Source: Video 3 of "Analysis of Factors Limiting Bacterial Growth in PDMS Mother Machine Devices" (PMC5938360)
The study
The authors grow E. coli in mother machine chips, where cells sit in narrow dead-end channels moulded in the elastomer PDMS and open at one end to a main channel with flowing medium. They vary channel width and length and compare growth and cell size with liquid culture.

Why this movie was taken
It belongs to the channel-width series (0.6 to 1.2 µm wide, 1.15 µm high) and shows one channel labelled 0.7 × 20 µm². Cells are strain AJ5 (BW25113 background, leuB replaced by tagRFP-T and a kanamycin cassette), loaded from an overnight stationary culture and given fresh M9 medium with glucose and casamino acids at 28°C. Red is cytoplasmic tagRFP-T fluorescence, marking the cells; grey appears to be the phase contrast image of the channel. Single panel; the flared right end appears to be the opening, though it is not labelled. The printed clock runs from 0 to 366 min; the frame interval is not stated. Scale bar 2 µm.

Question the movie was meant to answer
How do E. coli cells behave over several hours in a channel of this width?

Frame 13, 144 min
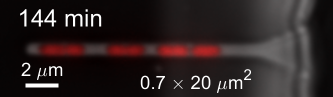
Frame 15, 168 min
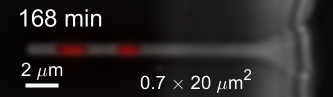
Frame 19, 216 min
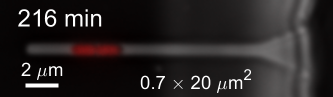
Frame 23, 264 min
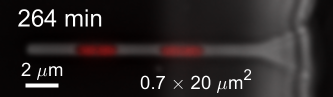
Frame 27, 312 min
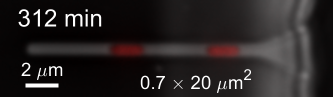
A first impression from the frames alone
Two outer daughters follow nearly the same accelerating path at the same time after birth, although they start about 3 µm apart in the channel. Frames: by my estimates from the contact sheets, the gap to the sister runs about 1.8, 2.5, 3.7, 5.3 µm at 168-204 min, and about 1.8, 2.6, 3.8 µm at 288-312 min. The inner pole's first two steps are about 0.9 and 1.5 µm in both. The outer daughter of the intervening division (240-264 min) is slower, about 1.8, 2.1, 2.6 µm. Inference: random flow pulses, or a force that depends only on distance to the mouth, would not readily give matching paths at different positions. The speed may instead follow time since division, cell length or gap size, for example through loosening grip as a newborn cell changes, or through solutes or fluid gathering between the cells. With two matching cases and one slower case, coincidence is quite possible.

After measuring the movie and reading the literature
Two bacteria slid out along matching paths
In one very narrow dead-end channel, two of four newborn bacteria slid away from their sisters along nearly identical speeding-up paths from starting points about 3 µm apart, but the other two did not, so the match is real yet too rare to show what sets the speed.

After most cells had left this 0.7 µm channel, one cell kept dividing and its mouth-side daughter slid outward each time. The first reader saw two daughters follow the same accelerating path from different starting points. Tracking confirms it for 2 of 4 daughters. From 168 min the gap to the sister was 2.04, 2.74, 3.96 and 5.72 µm; from 288 min it was 2.06, 2.77 and 4.17 µm. The shared steps were 0.90 and 1.57 against 0.93 and 1.54 µm, starting 3.13 µm apart. Drift was at most 0.05 pixel, and three edge thresholds give the same match.

No cause can be tested here: flow and growth were not varied, and frames are 12 min apart. The evidence for a rule is weak. The daughter at 240-264 min moved only 0.62 and 0.76 µm, and the last, which the reader left out, 0.24 µm in 6 min. All four pairs had similar septal dips in the last joined frame, so similar division stages were followed by different speeds. Length fails too (r = -0.05). Position does not collapse the eight steps (r = 0.17), but that rests on one daughter: without it r is 0.73. Gap size correlates best (r = 0.94; 0.83 or more leaving out any daughter), but the sister stands still, so gap partly restates the cell's own past movement; shuffled accelerating tracks have median r 0.58 and reach 0.94 in 0.8%. Simulated tracks with random gap-growth rates contain such a match in 40-65% of runs, independent steps in 6-12%. Coincidence is therefore ordinary under one model and not excluded under the other.

The likeliest account, inferred and not shown, is sliding of over-wide cells in an elastic channel with variable grip. The source paper, the nearest known work, reports that cells left most 0.7 µm channels and deformed the walls, and suggests a push from the more deformable open end. None of its five figures, nor its supplement, plots daughter tracks. What remains new is a description of four tracks.

A side regularity: after 156 min the sister steps toward the mouth by 0.56-1.99 µm in 4 of 4 intervals in which its partner leaves, against at most 0.47 µm in 13 others. Against a general rule, the dead-end cell of the packed channel moved at most 0.28 µm per interval. Suction, a pressure pulse or timing could produce it.

None of five other movies has comparable isolated pairs. The supplement figure's bar implies distances about 1.19 times larger, so absolute speeds carry that uncertainty.

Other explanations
Each rests on 8 steps from 4 daughters in one channel.
1. Time since birth (about 5%). For: T1 and T3; r = 0.52 with frames since separation. Against: in the last joined frame all 4 pairs have similar septal dips (0.63, 0.54, 0.67, 0.60 of peak; frames 14, 20, 24, 30), yet the following steps are 0.90, 0.62, 0.93, 0.48 µm. Births are blurred by 12 min.
2. Cell length (about 3%). Against: T4 (1.30 µm) is as short as T1 and T3 (1.25, 1.40) but slower; r = -0.05. T2 is longest (1.86) and slow.
3. Gap size (about 15%). For: r = 0.94 over 8 steps, 0.83 to 0.99 on leaving out any one daughter, 0.83 for one first step per daughter. Against: the sister stands still, so gap is start gap plus past steps; shuffles kept accelerating give median r 0.58 and reach 0.94 in 0.8%, the shuffle breaks within-track persistence, and four predictors were tried. At equal gaps of about 2.0 µm, T2 is a third slower than T1 and T3; step/gap is 0.32 in T2 against 0.42-0.57 in the others.
4. Flow or pump pulses (about 10%). Against as sole cause of the smooth paths: the sister moves 0.08 µm or less in most of those intervals (0.24 in 192-204) while the outer cell moves 0.6-2.2 µm. It could explain larger jumps, including 1.99 µm at 264-276 min.
5. Drift, display or edge artefact (about 2%): not supported.

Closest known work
Nearest: PMC5938360 (source, opened). Same movie, outward movement and suggested elastic drive; it has no daughter tracks. What is left as new is only the description of 4 tracks in one channel: acceleration, 2 of 4 matching, sister nearly still.
PMC13170230 (S. aureus in tapered submicrometre channels, passages read): net chain migration greater toward the wide side; different species and tapered channel; no post-division speed law in what I read.
PMC3658940 (0.3-0.8 µm PDMS growth channels, passages read): similar device; no ejection tracks in what I read.
PMC7576201 (width-controlled E. coli, passages read): division time of A22-treated cells, not sliding.
PMC7214458 (E. coli swimming in narrow channels, abstract only): flagellar swimming.
Mannik et al. 2009, PMC2729279 (could not be opened; found in a check's reference list): E. coli in sub-micron constrictions; a lead only, so a closer precedent may exist there.

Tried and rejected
Position (r 0.17 over 8 steps, but 0.73 without T1), length (r -0.05), frames since separation (r 0.52): none collapses the steps. Drift, repeated frames, edge threshold, red width: none explains the match. Half-maximum width of the grey channel was too unstable against the background to use, so wall deformation was not measured. No comparable pairs in Videos 1, 2, 4, 5, 8. In the packed phase outermost cells moved at varied speeds (about 1.6-1.9 µm per 12 min at 72-96 min) but were being pushed by neighbours, so were not pooled.

